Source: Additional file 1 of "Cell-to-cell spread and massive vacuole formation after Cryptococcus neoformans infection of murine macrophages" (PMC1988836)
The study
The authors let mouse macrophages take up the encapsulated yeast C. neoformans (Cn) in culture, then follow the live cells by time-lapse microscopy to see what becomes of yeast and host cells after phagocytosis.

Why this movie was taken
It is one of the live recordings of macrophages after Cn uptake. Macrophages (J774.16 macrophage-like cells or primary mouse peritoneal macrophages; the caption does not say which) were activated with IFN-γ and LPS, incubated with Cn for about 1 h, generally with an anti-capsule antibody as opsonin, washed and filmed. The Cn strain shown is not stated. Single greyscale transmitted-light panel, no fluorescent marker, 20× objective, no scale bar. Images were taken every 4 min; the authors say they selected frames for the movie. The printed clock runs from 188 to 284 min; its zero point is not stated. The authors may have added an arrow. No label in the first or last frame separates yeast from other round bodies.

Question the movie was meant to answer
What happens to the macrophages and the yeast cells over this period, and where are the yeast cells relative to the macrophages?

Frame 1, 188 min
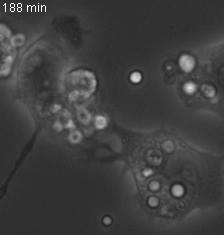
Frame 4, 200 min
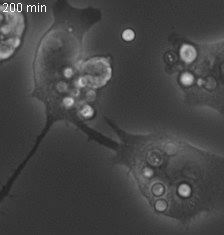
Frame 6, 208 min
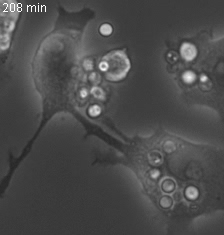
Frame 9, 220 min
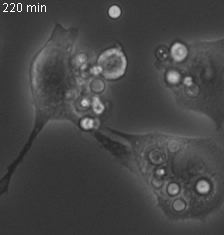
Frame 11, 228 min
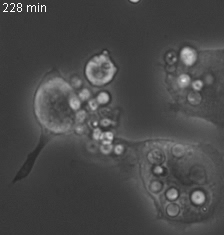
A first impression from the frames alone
A fluid-filled vacuole with loose contents, not only compact yeast, appears to move between hosts. Seen: this ring-bounded compartment is larger and less refractile than the yeast-like bodies. Its inner granules change arrangement between frames, and it keeps its identity before, during and after the crossing. Inference: if the membrane crosses intact, the route must accept a whole organelle, as temporary cell fusion or nibbling of a neighbour's cytoplasm (trogocytosis) would. Plain exocytosis would be expected to lose the vacuole membrane and fluid. That would separate the possible routes. Its content (yeast debris, a damaged yeast or no yeast) is unknown.

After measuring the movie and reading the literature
Pale, grainy compartment moves between two macrophages
In one filmed event, a pale ring-edged body with grains inside and two smaller neighbours move together from one macrophage into another in about 16 minutes; whether it is a fluid vacuole or a damaged yeast, and whether its membrane stays closed, cannot be told.

What is missing comes first. Nothing in this film marks a membrane, fluid or yeast wall, frames are 4 min apart, and there is one event. Whether a compartment crosses intact is therefore untested.

The movement itself is real. A ring-edged, grainy, pale body starts in the lower macrophage and ends in the left one, traceable by eye in all 25 frames, though partly covered in one. I followed seven bodies of the donor cell. Three, the pale body and two neighbours, go from 39-45 to 79-99 pixels from the donor nucleus. Three others stay within 37 pixels. The seventh ends at the cell margin and looks freed. The pale body then keeps its distance from the recipient's rear, so simple overlap is unlikely, though not excluded.

The three travellers keep their spacing to within 3-7 pixels across the crossing, while the pale body's spacing to the other four changes by 12-53. Two bodies that stay behind are just as steady with each other, so steady spacing shows shared surroundings, not a sealed package. During the crossing the cells share one broad outline, and later a bright seam lies between them. I infer direct transfer of donor cytoplasm by brief fusion or by a bite. Release and quick re-uptake remains possible, more so because one yeast seems to be freed at the same place. I tried to use a bright halo to tell inside from outside; it fails, since a yeast inside the donor is nearly as bright as free yeast.

The 'fluid-filled, loose contents' reading is weaker. The body is clearly less refractile than yeast, but not clearly larger than the largest yeast in its cell. Its grain pattern changes over tens of minutes, yet stays almost fixed for 12 min after the crossing (0.86-0.92). Grains loose in fluid would be expected to scramble. A damaged or partly digested yeast in a phagosome fits better, and focus or rotation could explain part of the change.

The source reports transfer of several yeast in this movie and often later extrusion, but not this body or the grouped move (Figures 1-3). The nearest known result is Ma and colleagues: yeast in a membrane-bound compartment passed directly after fusion. Whole-phagosome transfer is shown with labels for other fungi, and bulk transfer for bacteria. Later work describes cryptococcal transfer as release then uptake. What is left is a single unlabelled case of a known kind. The second movie cannot test it.

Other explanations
1) Release, then rapid re-uptake (dragotcytosis). For: named mechanism in later work; B3 appears freed at the same seam. Against: three bodies keep their spacing across. A release into a tight gap for less than 4 min is not excluded. About 22%.
2) Overlap: V stays in a donor lobe under or over the recipient. Against: V-nucleus distance doubles while A, B1 and B2 do not move away; V keeps station with the recipient's rear. Not excluded without a membrane marker. About 10%.
3) Identity swap at frames 15-16. Against: companion geometry. Under 5%.
4) Contents of V: an intact large yeast with inner granules. For: ring radius near B1, nearly fixed texture in frames 19-22. Against: low refractility throughout. About 25%, counted inside the 70% for yeast or remnant.

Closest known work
Nearest: PMC1976318 (Ma et al. 2007, opened, first 12,000 characters): yeast in a membrane-bound compartment passed directly to a neighbour after membrane fusion, within ten minutes of its onset, often followed by expulsion. Left as new here: one case in which a pale, granular body crosses along with two neighbours.
PMC1988836 (source, opened): same movie; reports transfer of multiple yeast by fusion.
PMC6746390 (opened, passages): whole-phagosome transfer of fungal spores from neutrophil to macrophage, shown with donor-membrane label, sometimes 2-3 spores together; other fungi and cells.
PMC4786427 and PMC6499538 (opened, passages): bacteria and cytosol taken from a living neighbour, in a double membrane partly from the donor plasma membrane; other pathogen.
PMC9302974 (opened, abstract to start of Methods): Cn transfer as sequential exocytosis and phagocytosis. The original dragotcytosis paper was not found by search and not read.

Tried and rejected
Halo as proof of staying inside: dropped, because B1 inside the donor is nearly as bright as free yeast (2.0-2.5 against 2.4-3.6). Line profiles for a seam: unreadable. Steady spacing as proof of one package: weakened by B1-B2. Automatic ring refinement jumped to neighbours in several frames, so hand-marked centres were used. Rotation-free texture matching was uninformative. 'Larger than yeast' failed against B1. V's brightening near frame 13 was set aside because B2's core also looked brighter at frames 12-14, although a later measure of B2 is flat at 1.6-1.9, so its cause is open. Movie S2 gave no usable replicate.

